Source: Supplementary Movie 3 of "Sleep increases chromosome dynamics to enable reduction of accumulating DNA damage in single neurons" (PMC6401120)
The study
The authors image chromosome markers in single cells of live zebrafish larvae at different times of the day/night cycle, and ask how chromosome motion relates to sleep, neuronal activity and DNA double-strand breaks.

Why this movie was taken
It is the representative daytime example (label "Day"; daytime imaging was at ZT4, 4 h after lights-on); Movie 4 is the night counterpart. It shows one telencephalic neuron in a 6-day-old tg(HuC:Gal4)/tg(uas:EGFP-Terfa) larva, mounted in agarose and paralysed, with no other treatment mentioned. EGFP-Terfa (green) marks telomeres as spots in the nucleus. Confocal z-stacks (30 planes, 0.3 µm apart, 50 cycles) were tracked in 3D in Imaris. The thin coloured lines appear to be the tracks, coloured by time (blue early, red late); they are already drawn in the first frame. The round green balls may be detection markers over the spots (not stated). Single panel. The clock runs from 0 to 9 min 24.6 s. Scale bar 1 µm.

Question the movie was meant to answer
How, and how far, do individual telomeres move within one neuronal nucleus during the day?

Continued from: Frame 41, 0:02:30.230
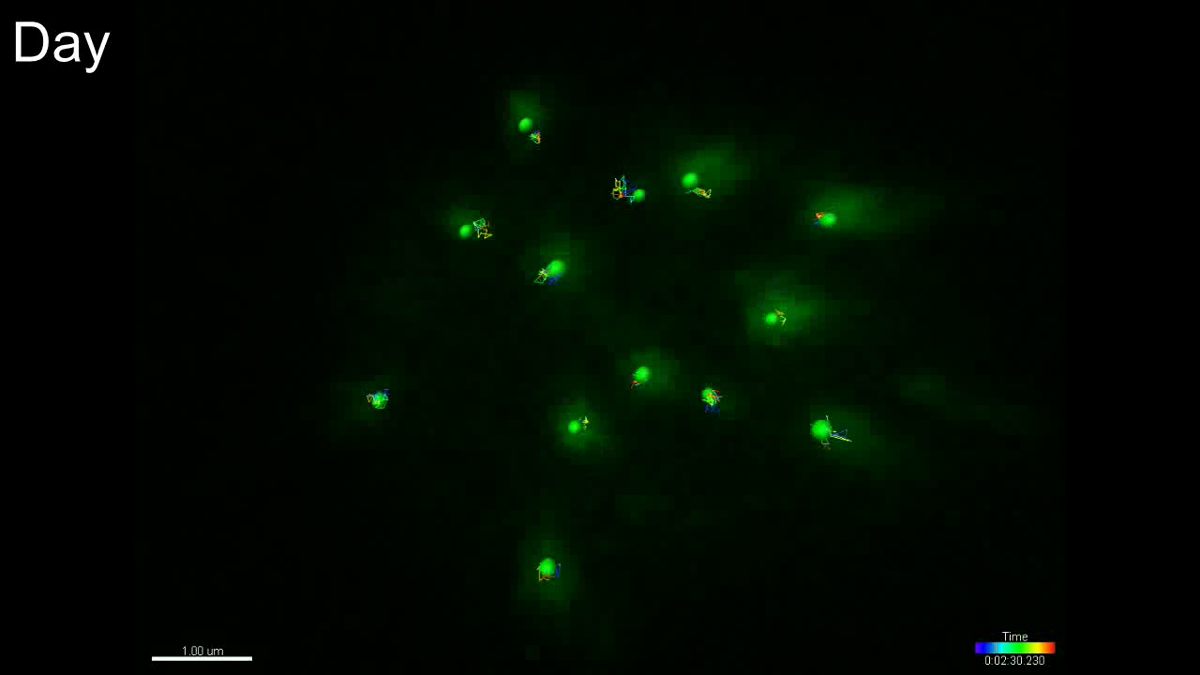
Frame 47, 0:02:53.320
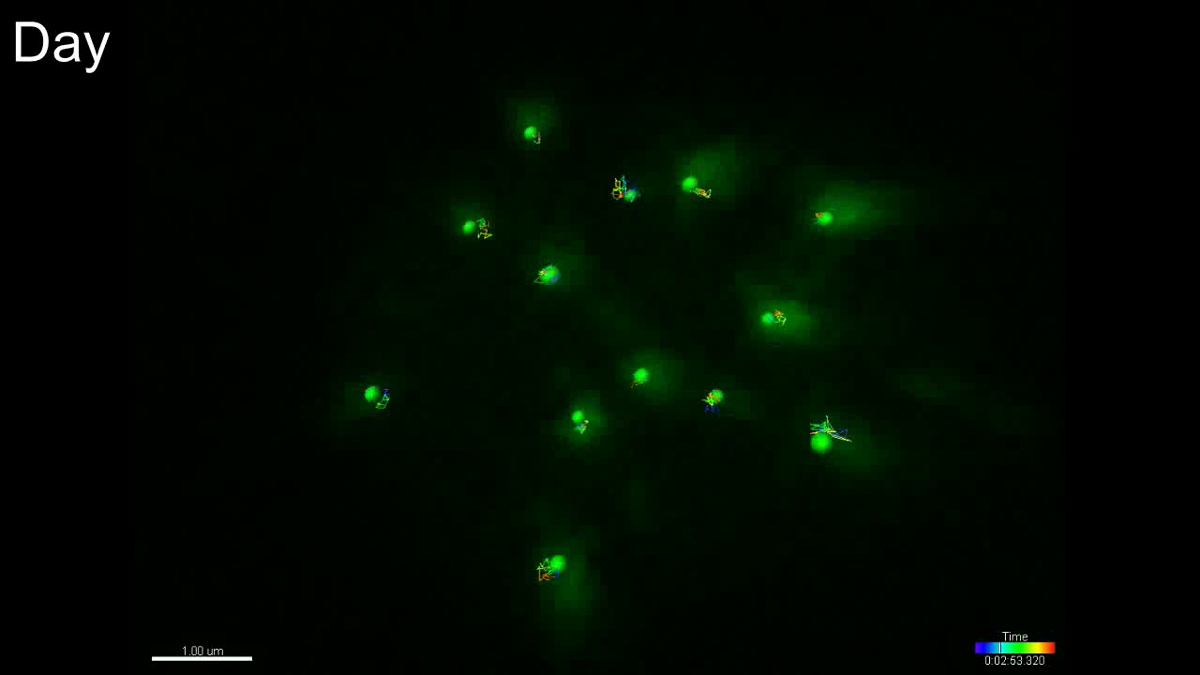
The peripheral telomere that stepped outward in the last cycle now gives back about 0.10 µm in two small steps. This passes the simple test set earlier and fits an elastic restraint, although error in placing it would add to such a return.

The outlying telomere that had just been pulled in creeps outward again by about 0.1 µm, in two steps of roughly 0.06 µm. It is probably fluctuating around a preferred position set by its chromatin chain or an attachment, rather than settling.

The swinging edge telomere shifts about 0.13 µm obliquely, then steps back along its usual line while staying displaced to one side. Its domain is therefore not a single narrow path, and a slower relocation cannot be excluded yet.

The close neighbours separate again to about 0.6 µm, further evidence against pairing. Root-mean-square displacement over 23 s is about 0.08 µm in projection, matching earlier values.

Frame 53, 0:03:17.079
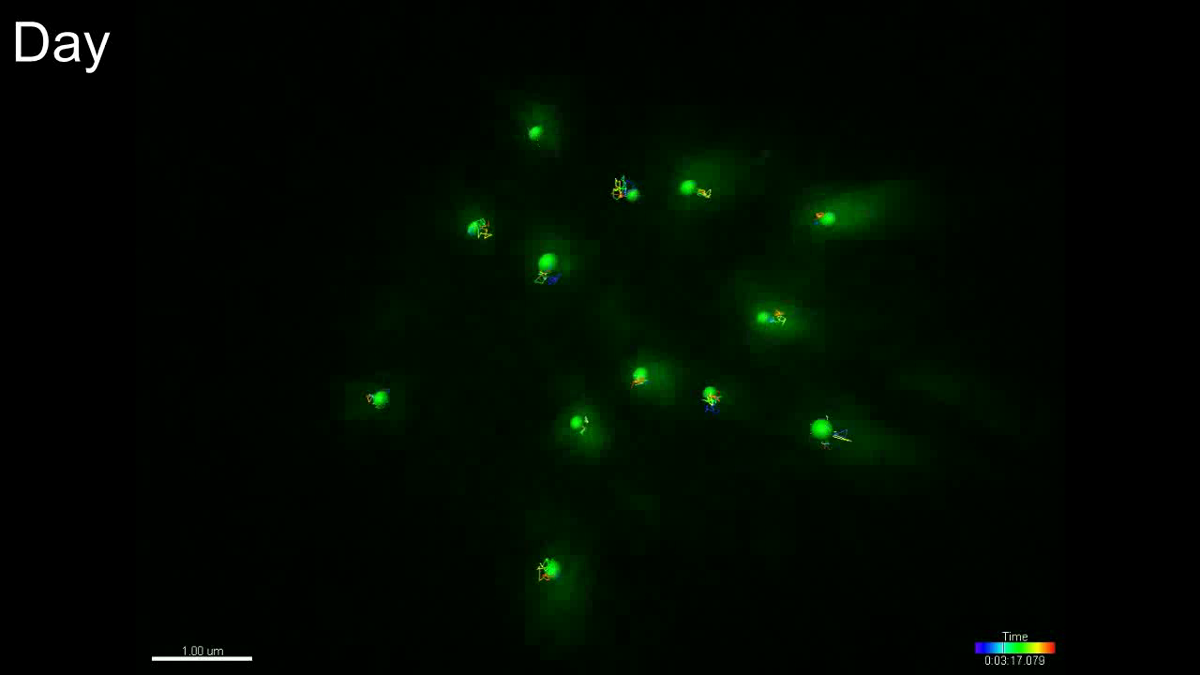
The edge telomere is pulled back from its sideways excursion: it reverses about 0.13 µm in two steps, the second larger, and ends near the middle of its track. This weakens the earlier suggestion of slow relocation and fits an elastic restraint that acts in more than one direction. The outlying telomere also reverses its last outward step, moving about 0.09 µm inward, mostly in the first cycle, so it keeps fluctuating around a preferred position.

An inner telomere does the opposite. It moves about 0.09 µm one way, turns, and continues about 0.11 µm another way to the margin of its track, perhaps exploring slack in its local chromatin.

Root-mean-square displacement over 24 s is about 0.07 µm in projection, close to the 0.08 µm that uncorrelated steps would give, so this interval alone says little about confinement and the returns of individual ends carry the evidence.

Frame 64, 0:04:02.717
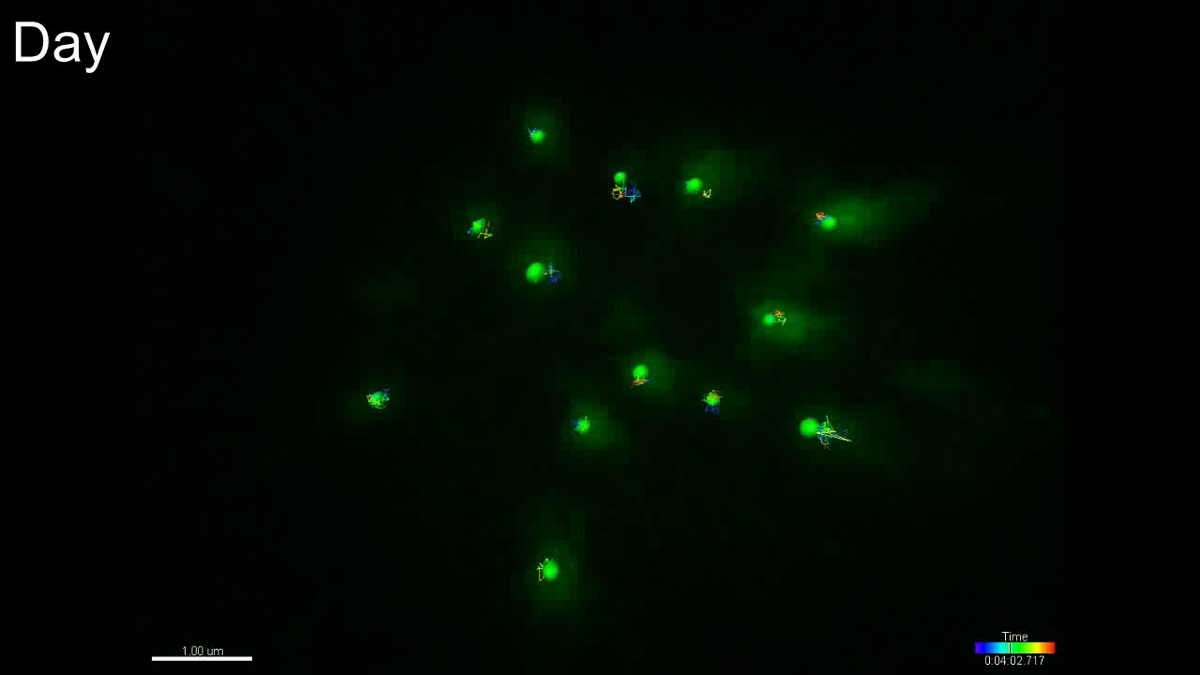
Two telomeres now shift their positions gradually instead of springing back, so elastic return does not describe every chromosome end on this timescale. One of the close neighbours moves about 0.2 µm, mostly in the first two cycles, and does not return within 46 s. Its later track lies mainly on the side it has shifted toward, though not at its present position, which suggests a partly lasting relocation. Its separation from its neighbour widens to about 0.7 µm, again arguing against pairing. A nearby inner telomere creeps about 0.15 µm over four small steps. Slow rearrangement of local chromatin, or rebinding of a tether, could produce such shifts.

The edge telomere still swings, moving 0.16 µm outward and later about 0.2 µm inward, while another inner telomere makes a 0.09 µm excursion and returns. Root-mean-square displacement over 46 s is only about 0.09 µm in projection, against roughly 0.13 µm if steps were uncorrelated. Restraint fits this shortfall, but placement error, which also makes steps reverse, would add to it, so how tightly the ends are held stays uncertain. Some local domains appear able to shift.

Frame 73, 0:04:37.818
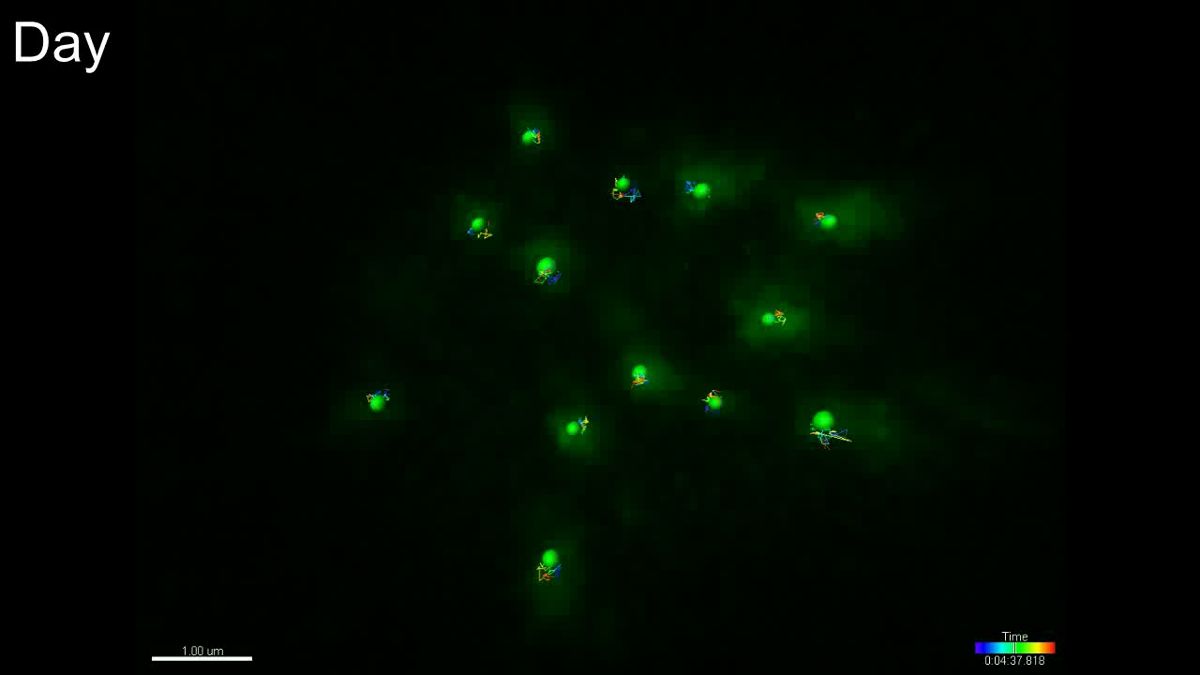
Local chromatin appears to hold most telomeres in place, and both slow shifts seen earlier partly reverse. The telomere that had moved about 0.2 µm goes slightly farther, then returns about 0.09 µm over two cycles, and the inner one that apparently crept away drifts about 0.12 µm back, aslant, in small steps. This weakens the idea of lasting relocation and suggests a slower relaxation within the same domain. The close neighbours nevertheless separate further, to about 0.8 µm, as the second also moves away.

The edge telomere moves about 0.16 µm back outward in one cycle, then alternates sideways by about 0.07 µm. An outlying telomere stays nearly still for two cycles before jumping roughly 0.14 µm inward; a local ATP-dependent kick or chance thermal motion could explain it.

Root-mean-square displacement over 35 s is about 0.08 µm in projection, against roughly 0.10 µm if steps were uncorrelated. The gap is modest and partly what placement error would give, so the slow multi-cycle returns are better evidence of restraint than this comparison.

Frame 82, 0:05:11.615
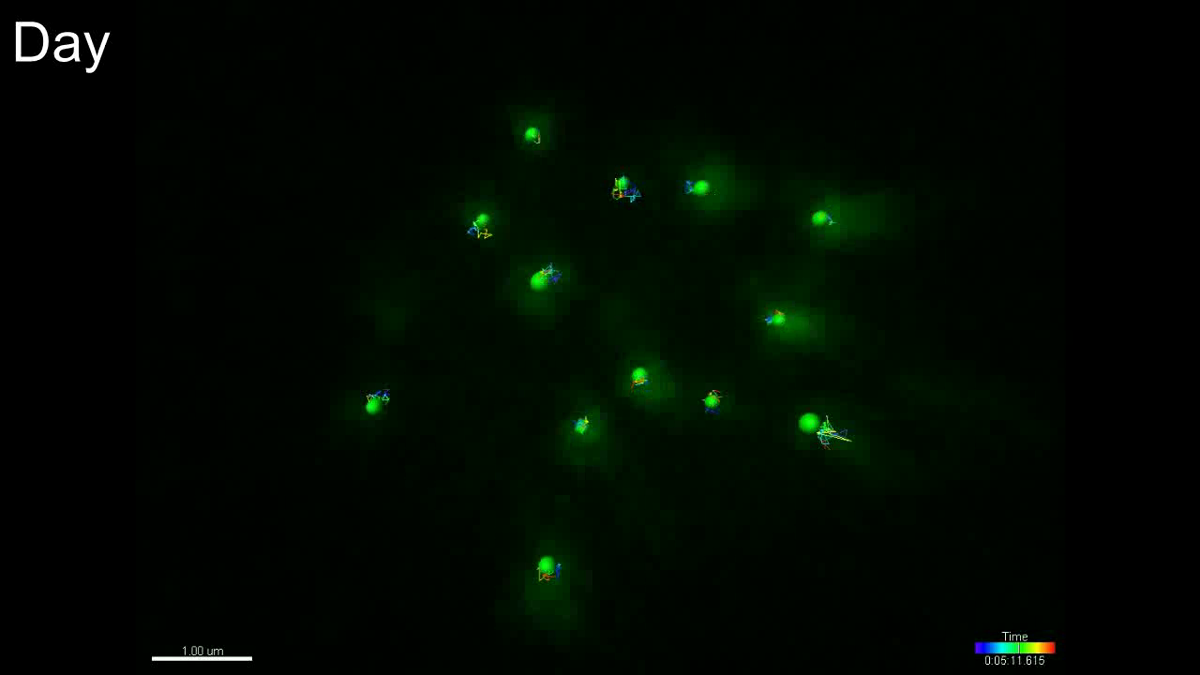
Elastic restraint and occasional jumps still describe these chromosome ends. The edge telomere is pulled about 0.10 µm back toward its track, rebounds by about 0.09 µm in the next cycle, then moves another 0.11 µm inward. It now sits at the inward side of its tangle, among its most inward positions so far, so whether it returns will again test its restraint. An inner telomere stays nearly still for two cycles, then jumps about 0.13 µm to the other side of its tangle, perhaps after release of a local contact or by chance.

One of the close neighbours makes a 0.1 µm excursion toward the other and returns, leaving them about 0.8 µm apart with no sign of pairing. In contrast, two other telomeres creep about 0.1 µm in roughly one direction, which may be slow relaxation of their surrounding chromatin.

Root-mean-square displacement over 34 s is about 0.08 µm in projection, against roughly 0.11 µm if steps were uncorrelated. Local restraint fits, with placement error probably contributing to the shortfall.

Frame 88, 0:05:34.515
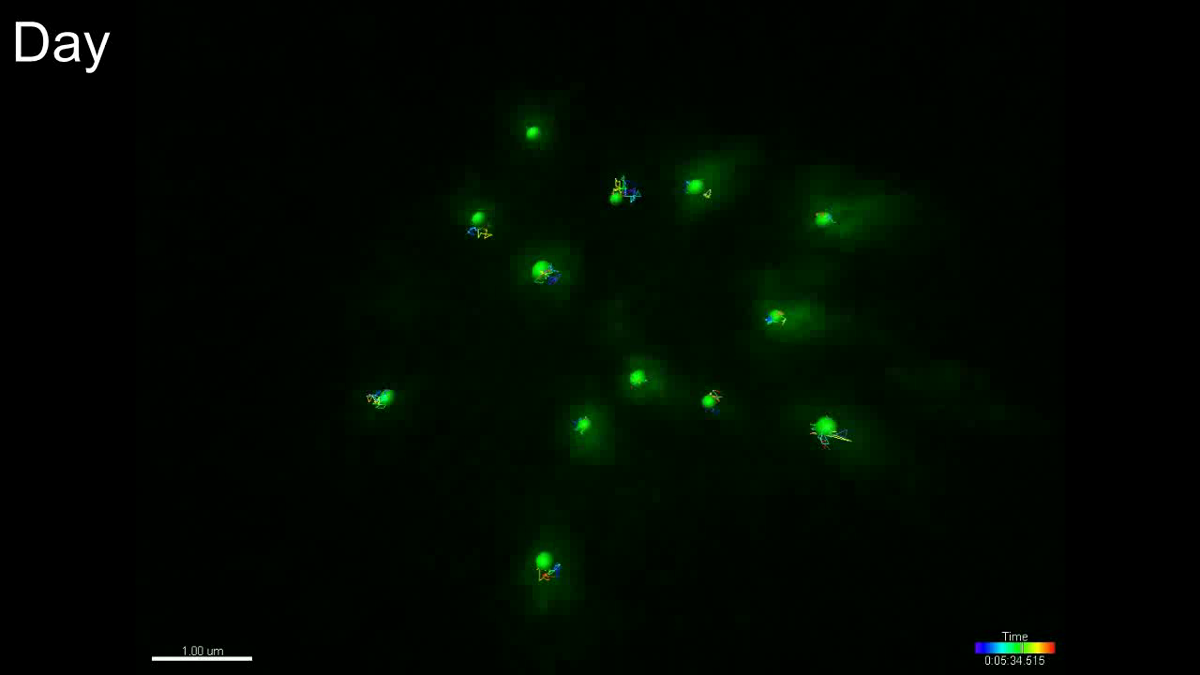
The most mobile chromosome end is pulled back again, passing the test set in the last note. From its far inward position, the edge telomere returns about 0.16 µm to the middle of its tangle in two shrinking steps, roughly 0.10 then 0.07 µm. This resembles a stretched chromatin chain relaxing, though two steps could shrink by chance.

An inner telomere moves about 0.07 µm away from its tangle, then about 0.13 µm back across it. In contrast, another inner telomere barely moves before jumping about 0.12 µm, and an outlying one shifts about 0.15 µm inward over both cycles; neither has yet reversed.

These four account for most of the motion, while the other nine end within about 0.07 µm of where they began, so local freedom looks uneven. Root-mean-square displacement is about 0.09 µm in projection, with net drift near 0.01 µm. That is close to what uncorrelated steps would give, so here only individual returns support confinement.

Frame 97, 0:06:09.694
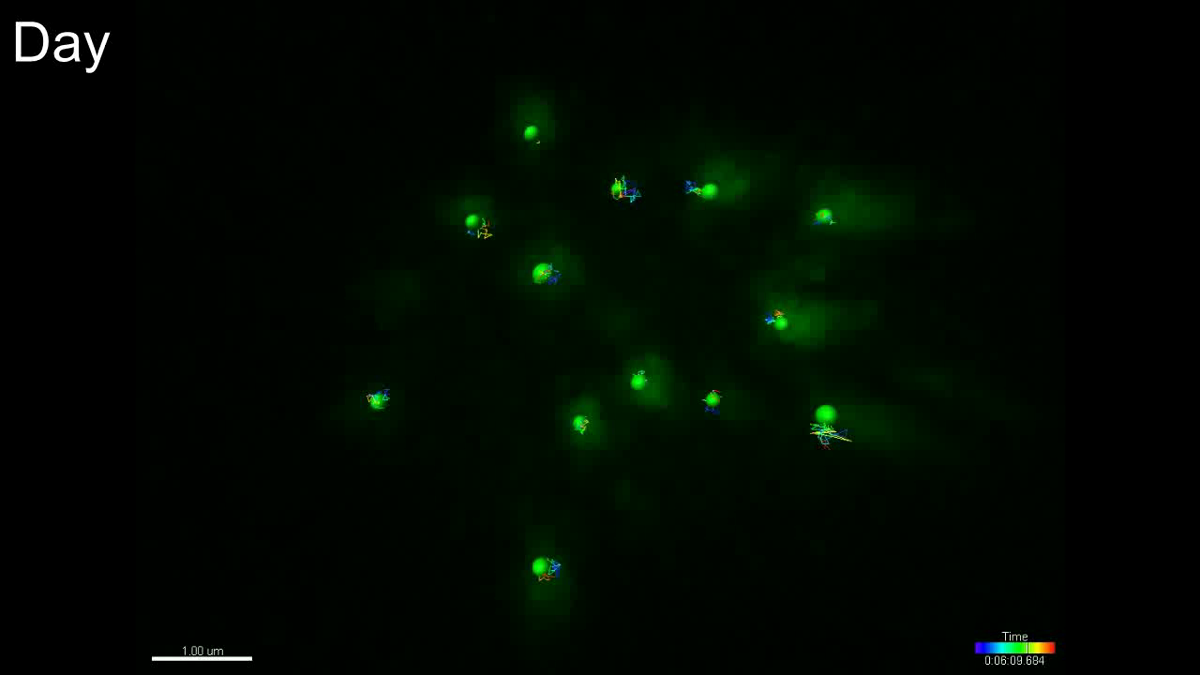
Some chromosome ends return within one or two cycles, as chromatin under tension would pull them, while others relax slowly over several. A peripheral telomere jumps about 0.11 µm outward, then returns in two shrinking steps, about 0.08 and 0.05 µm. The outlying telomere that had just moved inward now gives back about 0.09 µm in small steps, and two inner ones make excursions of roughly 0.1 µm and largely return.

One of the former close neighbours instead creeps about 0.15 µm in broadly one direction, and part of its later track lies near its new position. Local chromatin may have settled differently for a while; the pair now stands about 0.9 µm apart. The edge telomere has left its usual line of travel, ending about 0.12 µm sideways without yet returning.

Root-mean-square displacement over 35 s is about 0.08 µm in projection, or 0.07 µm without the edge telomere, against roughly 0.11 µm if steps were uncorrelated. Restraint fits this gap, and one mobile end does not create it, but placement error would also widen it.

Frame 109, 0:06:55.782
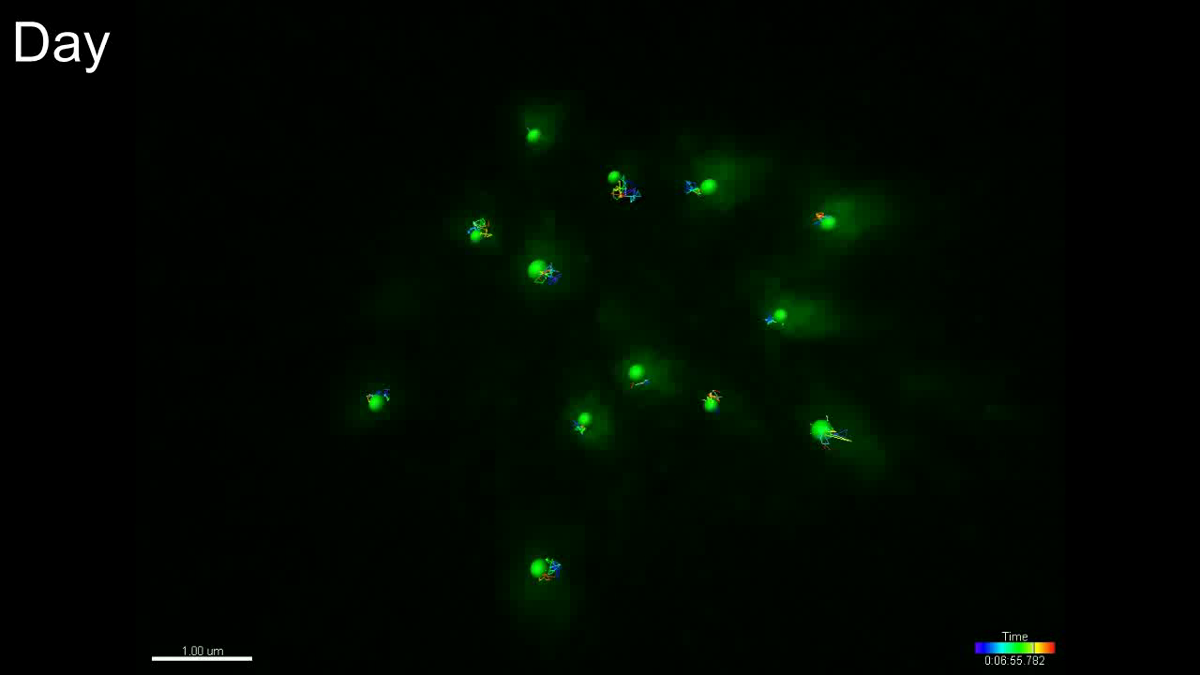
The most mobile end comes back again, as an elastic pull from local chromatin would make it do. The edge telomere reverses its sideways excursion by about 0.13 µm in one cycle, pauses for two, then moves about 0.06 µm inward. The sideways displacement has lasted no longer than earlier ones.

Not every end springs back. The former close neighbour that crept away stays within about 0.05 µm of its new position over most of these 46 s, which strengthens the case for local chromatin settling differently for a while. Its former partner moves about 0.12 µm outward, leaving them just over 0.9 µm apart. Two telomeres move little for three cycles, then jump about 0.07–0.09 µm in opposing directions, perhaps through chance or release of local contacts.

Root-mean-square displacement is about 0.09 µm in projection, against roughly 0.10 µm if steps were uncorrelated. The pooled motion here is therefore hardly distinguishable from an unrestrained walk, and slow local relaxation is as visible as confinement.

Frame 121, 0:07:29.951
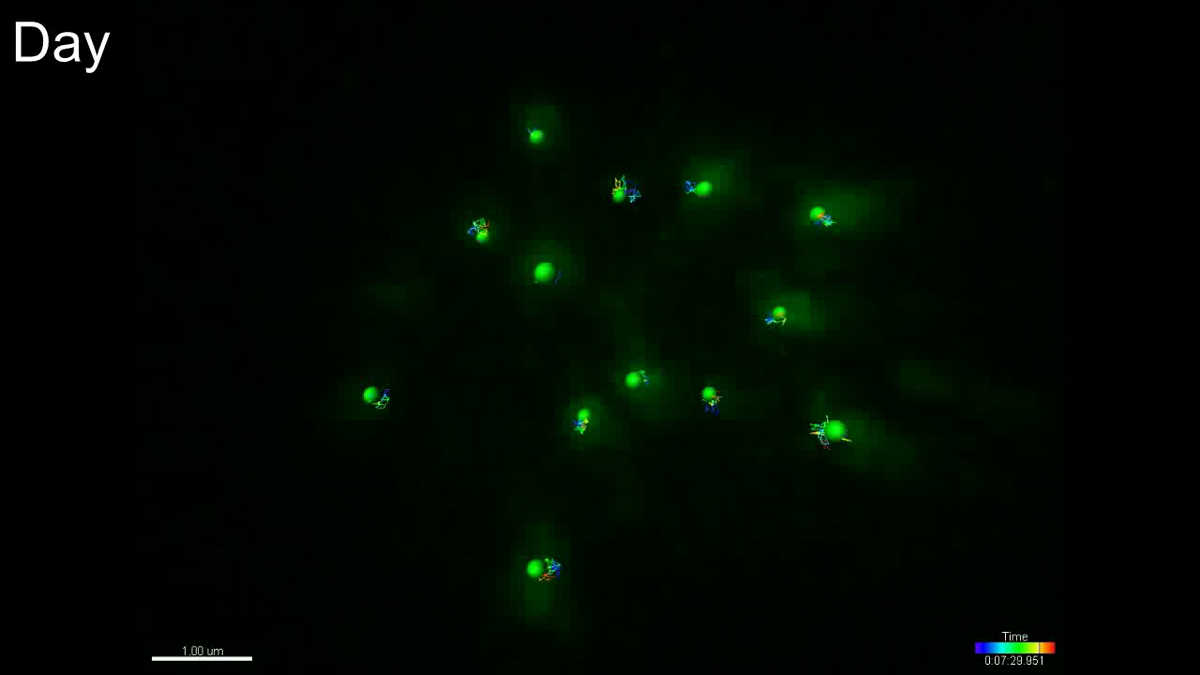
The most mobile chromosome end makes its widest swings so far, yet still turns back each time. In consecutive cycles the edge telomere moves about 0.30 µm outward, 0.35 µm inward and 0.20 µm outward again. Such a range could come from a long, slack chromatin segment with an elastic restraint, perhaps given ATP-dependent kicks. However, the two widest swings run almost exactly along its elongated blur, where movement or error in depth would show up as sideways motion, so they may say little about freedom across the nucleus.

The former close neighbours also give ground. One returns about 0.18 µm to its tangle, mostly in the last cycle, and the other moves back about 0.06 µm, narrowing their separation to roughly 0.85 µm. Their wider spacing remains, but neither end looks fixed where it had settled. A peripheral telomere instead shifts about 0.11 µm and stays there for two cycles.

Without the edge telomere, displacement over 34 s is about 0.09 µm, close to the 0.10 µm of uncorrelated steps, so the pooled comparison here mainly reflects that one telomere.

